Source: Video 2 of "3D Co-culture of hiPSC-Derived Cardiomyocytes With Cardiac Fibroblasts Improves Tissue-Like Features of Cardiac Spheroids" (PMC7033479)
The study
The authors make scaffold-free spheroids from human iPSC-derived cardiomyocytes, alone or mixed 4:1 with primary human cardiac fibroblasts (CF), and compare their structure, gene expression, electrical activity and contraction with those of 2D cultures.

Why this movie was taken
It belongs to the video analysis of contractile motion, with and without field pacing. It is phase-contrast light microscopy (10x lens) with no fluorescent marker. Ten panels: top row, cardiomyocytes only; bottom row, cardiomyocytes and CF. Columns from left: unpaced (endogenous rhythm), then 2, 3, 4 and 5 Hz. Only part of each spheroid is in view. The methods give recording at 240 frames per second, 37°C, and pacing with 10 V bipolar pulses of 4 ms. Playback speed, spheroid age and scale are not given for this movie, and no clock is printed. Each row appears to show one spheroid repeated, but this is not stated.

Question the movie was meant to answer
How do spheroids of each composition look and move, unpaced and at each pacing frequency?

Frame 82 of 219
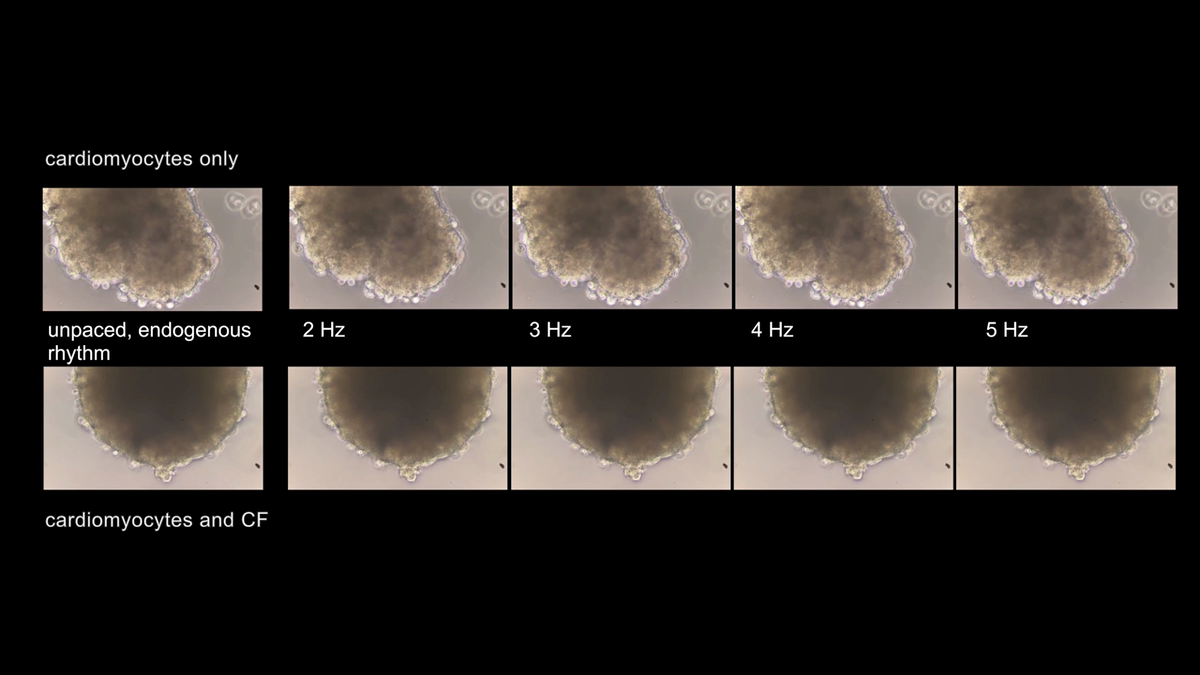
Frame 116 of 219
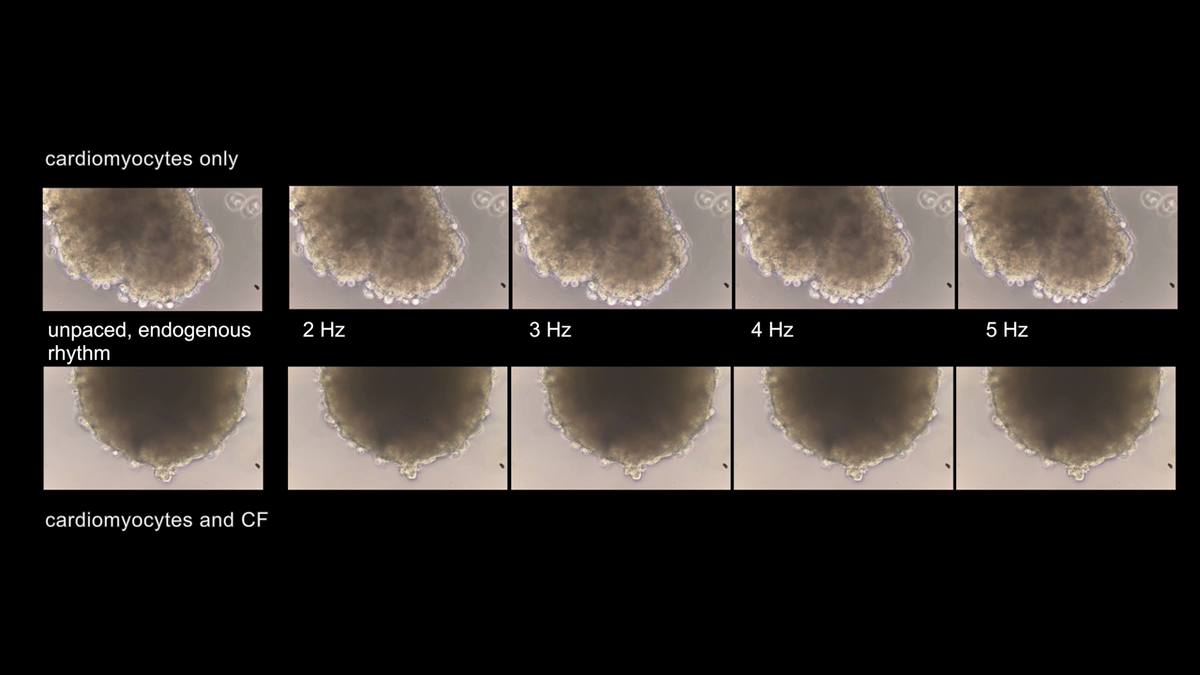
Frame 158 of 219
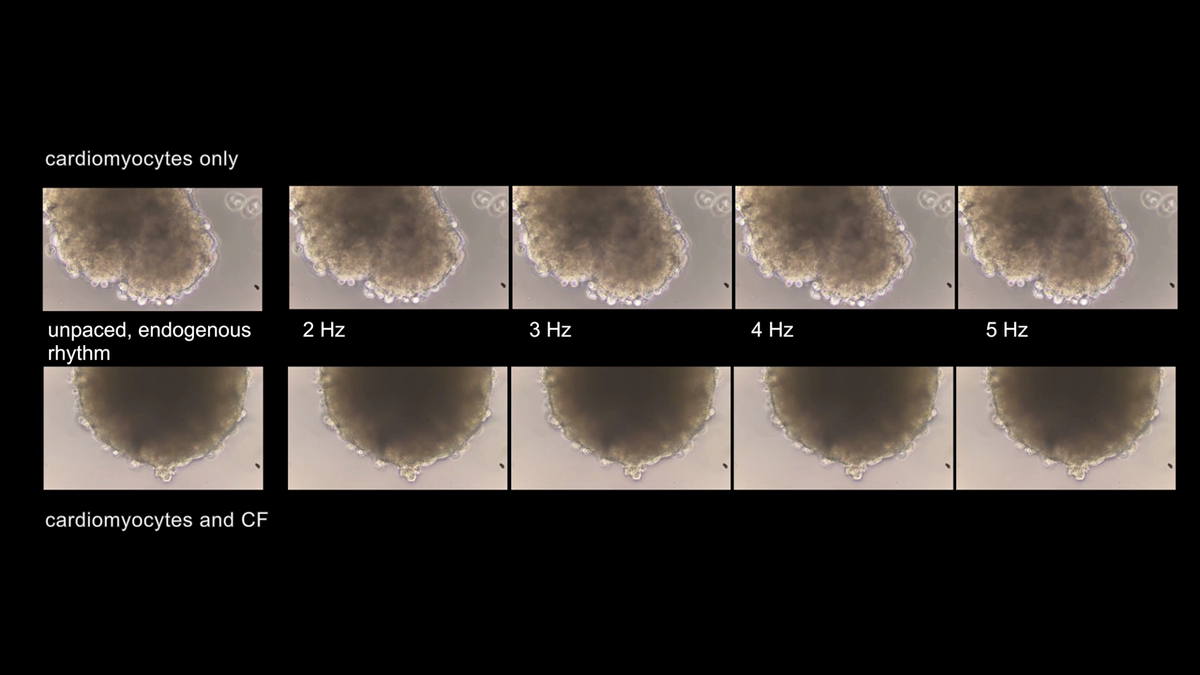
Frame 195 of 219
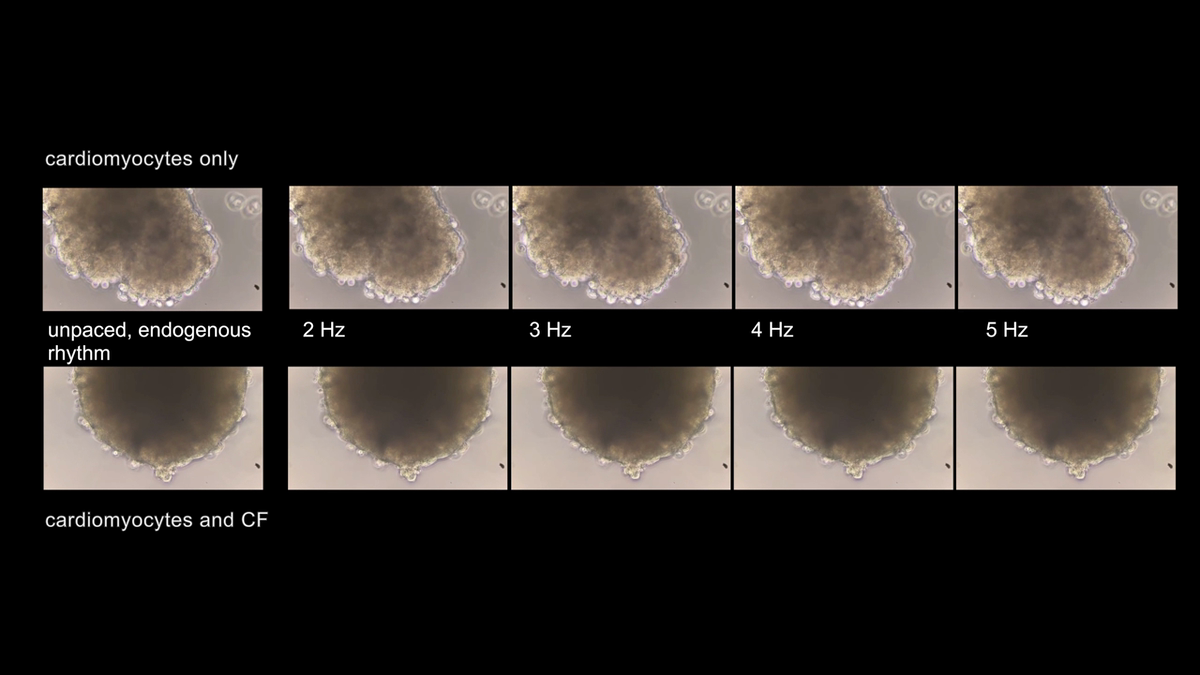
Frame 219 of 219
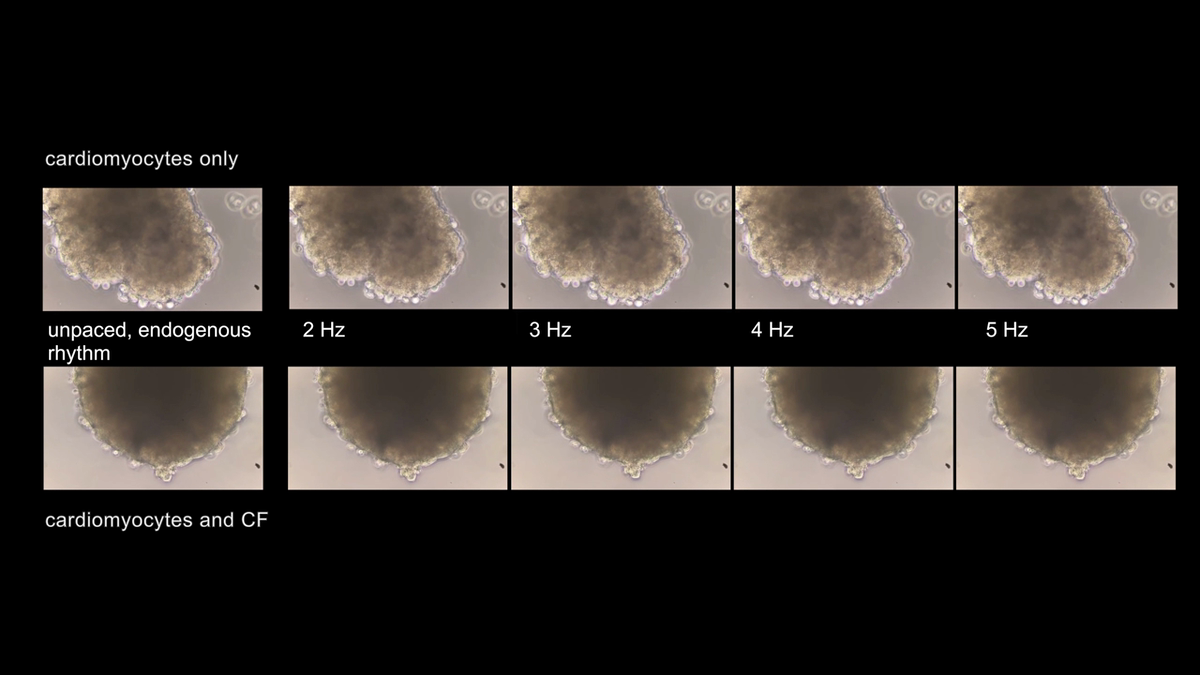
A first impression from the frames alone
Grouped rhythm under slow pacing: early beats creep ahead, then a pause resets them about every four pulses. Seen: intervals run at about 12 frames and are interrupted by pauses of nearly 15 before the beats near 113 and 164 and almost 14 before 213. These resets are about 50 frames apart, close to four 2 Hz cycles of 12.6 frames, so the average rate still equals the pacing rate. The mixed rim at 2 Hz stays regular. Small shoulders in relaxation near 102-103 and 152-153 precede the first two pauses. Inference: the native pacemaker, faster than 2 Hz, fires ahead of the pulses until a pulse falls late enough in the beat to delay the next one, as in phase resetting or modulated parasystole. The delay would be about 2 to 3 frames. With a repeat so close to a whole number of pulses, a clip looped every 2 s must also be excluded, although no looping was found.

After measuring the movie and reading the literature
Slow pacing and native heartbeat may compete
In one heart-cell spheroid paced slightly more slowly than it beats by itself, beats came early and were then held back by four pauses, the two longest following a clear extra twitch, which suggests but does not prove that the pulses were resetting its own rhythm.

The tests that would settle the mechanism, stimulus marks and single pulses at chosen phases, cannot be run on this file. What follows is one spheroid in one recording.

Left alone, the cardiomyocyte-only spheroid beats every 11.56 frames (2.19 Hz on a clock taken from the other paced panels); the mixed one beats every 16 frames. Pacing at 2 Hz is therefore too slow only for the pure spheroid. That panel alone is irregular: interval SD is 0.88 frame, against 0.14-0.24 in the seven panels paced above their native rate.

The timing described by the first reader is there. Long intervals of 14.6, 14.4 and 13.7 frames end at 112, 163 and 212, and a smaller one of 13.2 at 35. Gaps are six, four and four beats, so strict grouping by four is not established. The whole visible spheroid takes part. Sixteen intervals fill 16.01 pulse periods, and the clip is not looped.

A small extra twitch in relaxation, about a tenth of a beat, precedes the two longest pauses clearly and the third faintly; the fourth has none. The likely reading, about 70%, is that beats run ahead until a pulse lands roughly 180 ms into a beat, partly re-excites the tissue and delays the next beat. Several results limit this. Without those three beats the link between shoulder and delay vanishes (r = 0.08). Inferred pulse phase barely beats a shuffled null (p = 0.03). Only two of 16 intervals are at the native rate, so the rhythm between pauses is not simply free running. Pulse timing and pacemaker delay remain inferred.

Contraction size alternates through all 17 beats and is not a sampling effect. All four pauses follow a small beat, but four of eight small beats had no pause and four events may be chance.

The source paper says that pacing below 2 Hz gave irregular patterns because native activity persisted. Its Figure 6A 2 Hz trace plots a shoulder, a pause and alternation without comment. Seven of its intervals match this movie (r = 0.97; p = 0.001-0.01), so it probably shows the same recording, which would put a cardiomyocyte-only trace under a co-culture caption. The figure continues three intervals past the movie's end without another long pause.

Phase response curves with delay by early stimuli are already published for hiPSC-cardiomyocyte spheroids (PMC12900431). This is an ordinary, probable case of rate competition; the practical point is that a mean interval of 500 ms does not prove stable capture.

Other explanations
Looped or spliced clip: about 1%; excluded by pixel comparison.
Uneven pulses: about 8%; cannot be excluded without marks. Against: all other paced panels are even, and late pulses alone would not explain the shoulders.
Spontaneous after-contractions with pauses, unrelated to the pulses: about 12%. For: one pause lacks a shoulder and the phase test is marginal. Against: none in 18 unpaced beats, and the match of 16 beats to 16.01 pulses would be coincidence.
Progressive capture failure (Wenckebach type): about 3%; beats come earlier, not later, before pauses.
Resampling jitter: about 1%; other panels limit interval SD to 0.24 frame in every faster-paced panel, against delays of 2-3 frames.
Other: about 5%.

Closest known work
Nearest paper opened: PMC12900431 (passages). It measured phase response curves in six spontaneously beating hiPSC-CM spheroids: early stimuli leave the cycle unchanged or lengthen it, later ones shorten it, with a discontinuity at 0.38-0.71 of the cycle, and it mapped entrainment patterns. Same: tissue and delay by early stimuli. Differs: optogenetic pulses, optical voltage, slower spheroids (0.33-1.26 Hz). Left as new: only the mechanical look of it under field pacing (a small extra twitch before 3 of 4 pauses, and its coincidence with size alternation), in one spheroid.
PMC7033479 (source, opened): irregular beating below 2 Hz stated, and the 2 Hz shoulder plotted.
PMC1281002 (chick atrial aggregates, cited by PMC12900431): tried, not in the open collection, not read.
PMC7511828 and PMC11666346: seen in searches only, not opened.

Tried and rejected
Looped clip: rejected. Confined to the free lobe: rejected. A separate region still keeping the native period: none seen. Background as a stimulus mark: it fluctuates at 12.7 frames but cannot be separated from the moving spheroid or compression. Alternation as a frame-sampling artefact: rejected. Alternation set by preceding interval: weak, r = 0.36 and 0.24 within parity. Graded shoulder-delay relation: rejected, r = 0.08 without three beats. Strict four-beat grouping: gaps 6, 4, 4. First Video_1 measurement failed on black end frames; repeated, the left copy is regular at 24.2 frames and the right alternates 12.4/11.7 - not an underdrive test.

